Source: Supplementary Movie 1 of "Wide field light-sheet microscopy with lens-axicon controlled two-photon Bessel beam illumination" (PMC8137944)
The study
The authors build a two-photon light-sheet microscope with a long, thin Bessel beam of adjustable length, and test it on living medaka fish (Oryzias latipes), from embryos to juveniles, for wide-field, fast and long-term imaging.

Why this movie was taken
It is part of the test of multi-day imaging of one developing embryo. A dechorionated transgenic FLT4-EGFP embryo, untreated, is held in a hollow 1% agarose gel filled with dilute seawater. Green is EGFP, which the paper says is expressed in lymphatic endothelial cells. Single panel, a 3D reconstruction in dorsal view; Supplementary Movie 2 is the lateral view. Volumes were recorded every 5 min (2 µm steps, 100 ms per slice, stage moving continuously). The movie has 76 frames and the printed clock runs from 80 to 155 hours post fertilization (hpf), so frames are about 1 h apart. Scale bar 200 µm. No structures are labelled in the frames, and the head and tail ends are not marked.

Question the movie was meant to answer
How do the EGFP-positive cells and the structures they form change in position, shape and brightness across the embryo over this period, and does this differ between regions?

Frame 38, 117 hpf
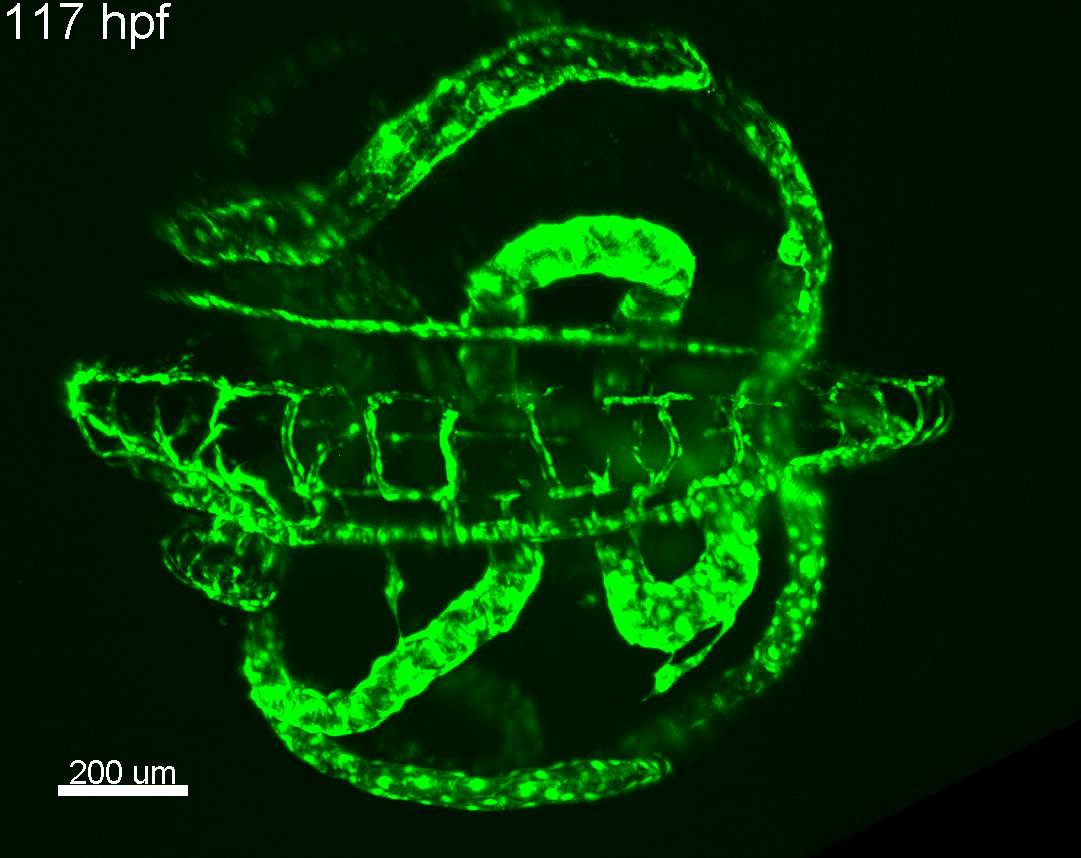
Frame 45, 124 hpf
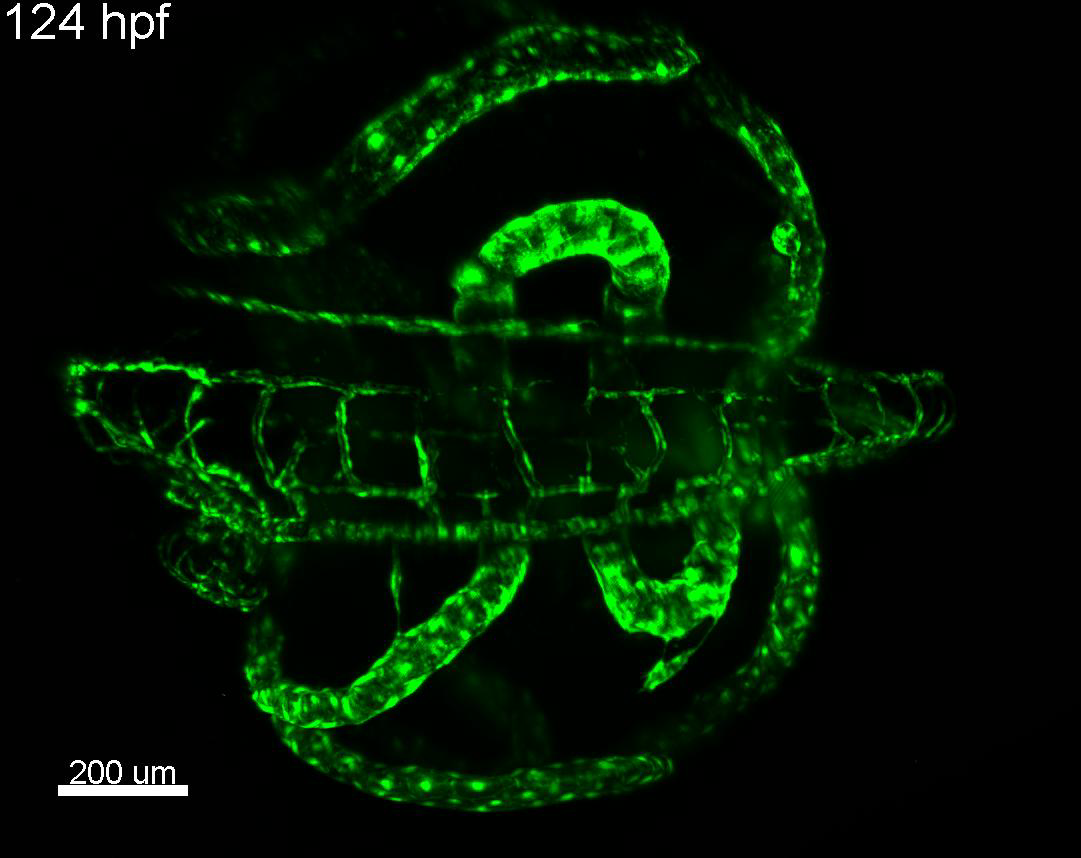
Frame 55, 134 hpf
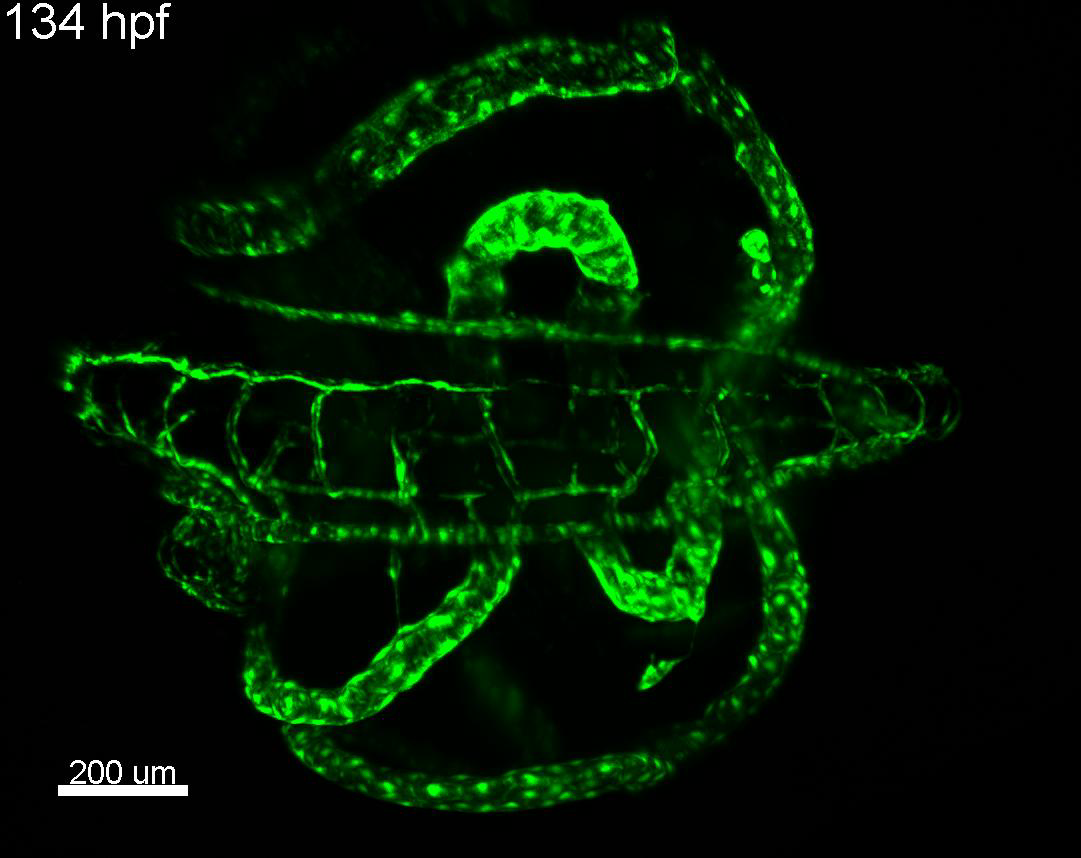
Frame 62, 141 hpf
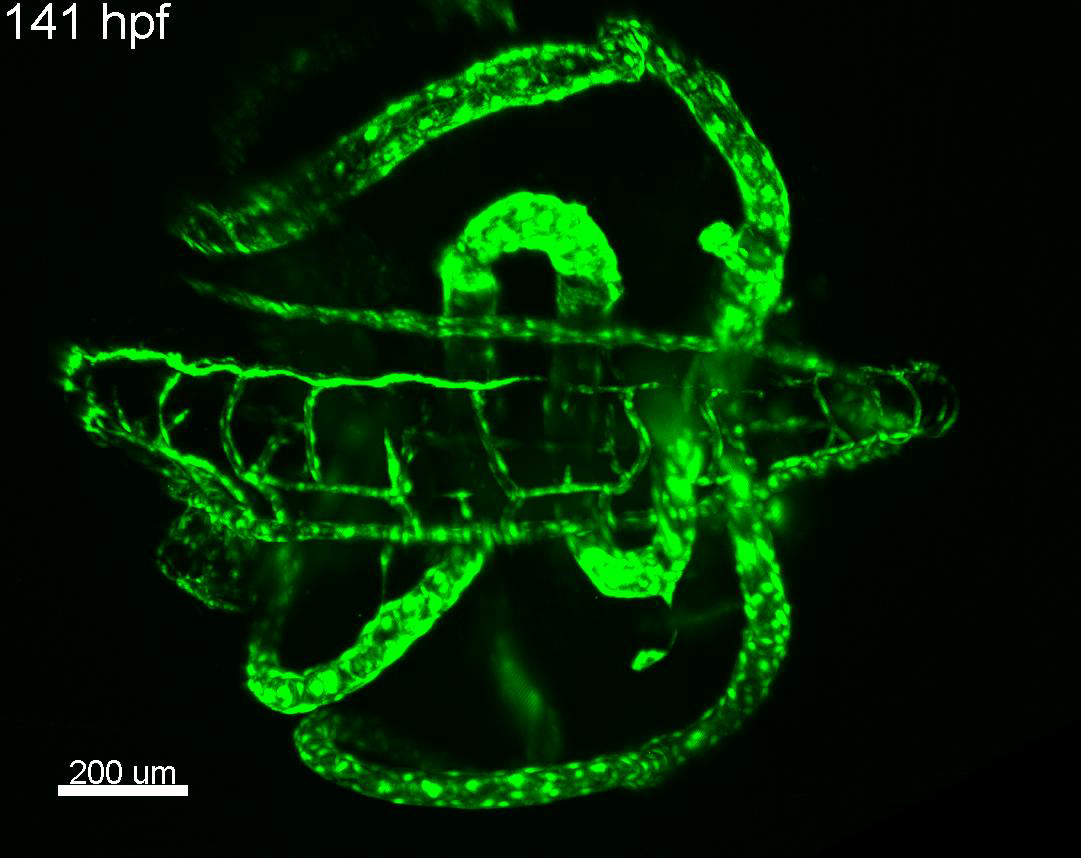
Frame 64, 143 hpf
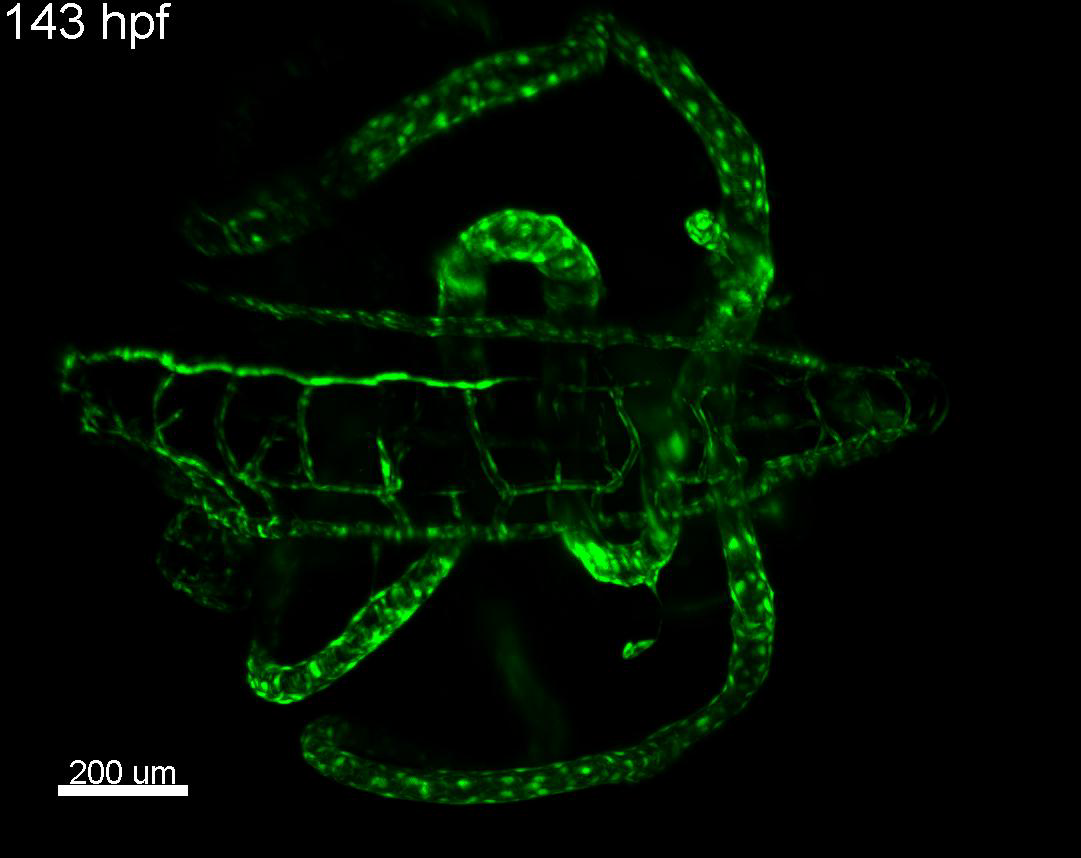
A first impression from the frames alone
A detaching branch may supply the midway thread. One axial branch is thicker and brighter than its neighbours from about 97 to 117 hpf. Its upper end then leaves the tip line and drops to a spiked stump that lasts to 155. The midway thread first shows at 116-117, while the branch is withdrawing, and the stump appears to stop close to the thread's level. The notes treat these as separate events: a failed connection and a new route. In zebrafish, lymphatic precursors gather midway up the trunk at the horizontal myoseptum. My inference is that this thick branch could be a secondary venous or lymphatic-type sprout whose cells feed the thread instead of simply failing. The match in height is a projection and may be chance.

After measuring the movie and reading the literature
Branch and mid-level thread cross only in projection
In one medaka embryo a bright vessel branch really does lose its upper connection, but the thin thread it seems to touch is missing from that level in the side view and began hours earlier, so the branch probably did not supply it.

First, the limits. This is one branch in one embryo. No cell could be followed in 3D, and the thread was not found in the side view, so its depth is inferred from where it is missing.

The question was whether a thick vessel branch in the mid-trunk, which loses its upper attachment, feeds the thin lengthwise thread it seems to meet.

Both structures are real. The branch is wider than its neighbours and saturates the display. In the dorsal movie its tip stays put until 118 hpf, then moves about 40 um from the tip line, while the neighbours keep their upper parts in 16 of 16 readings. A stump remains to the end. In the side view, however, the tip hardly changes height, so the lost part ran mainly toward the tip line, or partly lost its fluorescence. The thread appears earlier than reported: on the anterior side it rises at 112-114 hpf, six to seven hours before the tip moves. On the posterior side haze obscures its onset.

There is a tempting sequence against my reading. At 113-119 hpf a bud sits on the branch at the thread's level, and at 121-122 hpf a long bright cell lies in the thread just beyond it. In one projection this looks like a cell stepping off.

The side view of the same embryo argues otherwise. The branch stands alone there against dark background. If the thread touched it, the thread should appear at a known level. In 26 of 27 informative frame-sides it does not, though an added copy of the thread is recovered and the fine tip line is found in all 32 frame-sides. The exception, frame 39 on the posterior side, shows a weak ridge off the expected level, during the very sequence above, and stays ambiguous. The bright cell at 121-122 hpf is itself absent from that level. The thread probably lies at least about 25 um away at the crossing (inference).

The source paper discusses neither structure. It labels a mid-level spinal lymphatic at two weeks, which the thread may foreshadow (untested). In zebrafish, secondary sprouts commonly connect, disconnect and supply mid-level lymphatic precursors, so the idea was reasonable and would have been a known kind of event.

My conclusion: two structures overlapping in projection, about 80% likely. A hidden transfer between hourly frames is not excluded; the source of the thread's cells and the cause of detachment are untested. The authors' five-minute volumes could settle it.

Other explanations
(1) Branch cells enter the thread where the two cross (first reader). For: bud, bright-cell timing, dorsal height, ambiguous frame 39. Against: no thread at that level in 26 of 27 informative cases, earlier onset. About 6%.
(2) Cells leave the branch and dive to a deeper thread between hourly frames. For: 1 h gaps; haze could hide the lower path. Against: no linking process seen; not excluded. About 8%.
(3) The thread is level with the branch but the side-view render hides it. For: rendered, saturated images. Against: the tip line is detected in 32 of 32 cases and neighbours are visible there. About 4%.
(4) Other, including a wrong match of the branch between views. About 2%.
Separate question: is the withdrawal partly a local loss of EGFP? For: the side-view tip does not drop. Against: neighbours stay bright to the tip line in 16 of 16 readings, which rules out a global gain change but not local loss. About 25%, independent of the above.

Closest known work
PMC6737902 (opened at passages), nearest: in zebrafish, secondary sprouts commonly join intersegmental vessels (at least 77.5% of future arterial ones transiently), then disconnect and form lymphatic precursors at the horizontal myoseptum. Same: a connection made, then lost, near a mid-level lymphatic. Differs: species, and known vessel identity; there the sprout supplies the precursors, which is not supported here.
PMC9042226 (opened at passages): precursors rise from the cardinal vein to the myoseptum, then move up or down to build trunk lymphatics; no detaching stump in the passages read.
PMC8205915 (not opened; abstract): venous versus lymphatic choice of secondary sprouts.
Left as new: only an unremarked detachment of one FLT4-positive branch in one medaka embryo. My searches found no medaka trunk-lymphatic paper, which is weak evidence of absence.

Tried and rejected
First side-view match was wrong: I followed another thick branch at x about 300, rejected because spacing and the tip-bar pattern at 101 hpf did not fit. Looking for the thread in late frames, when gut loops move away, did not locate it. Five of 32 frame-sides were uninformative: right frames 34-36 (haze), left frame 56 (thread too faint) and left frame 60 (added copy only 1.9). Automatic spur and bud rows beside the saturated branch were noisy by several pixels. Saturation prevents asking whether signal lost by the branch equals signal gained by the thread.

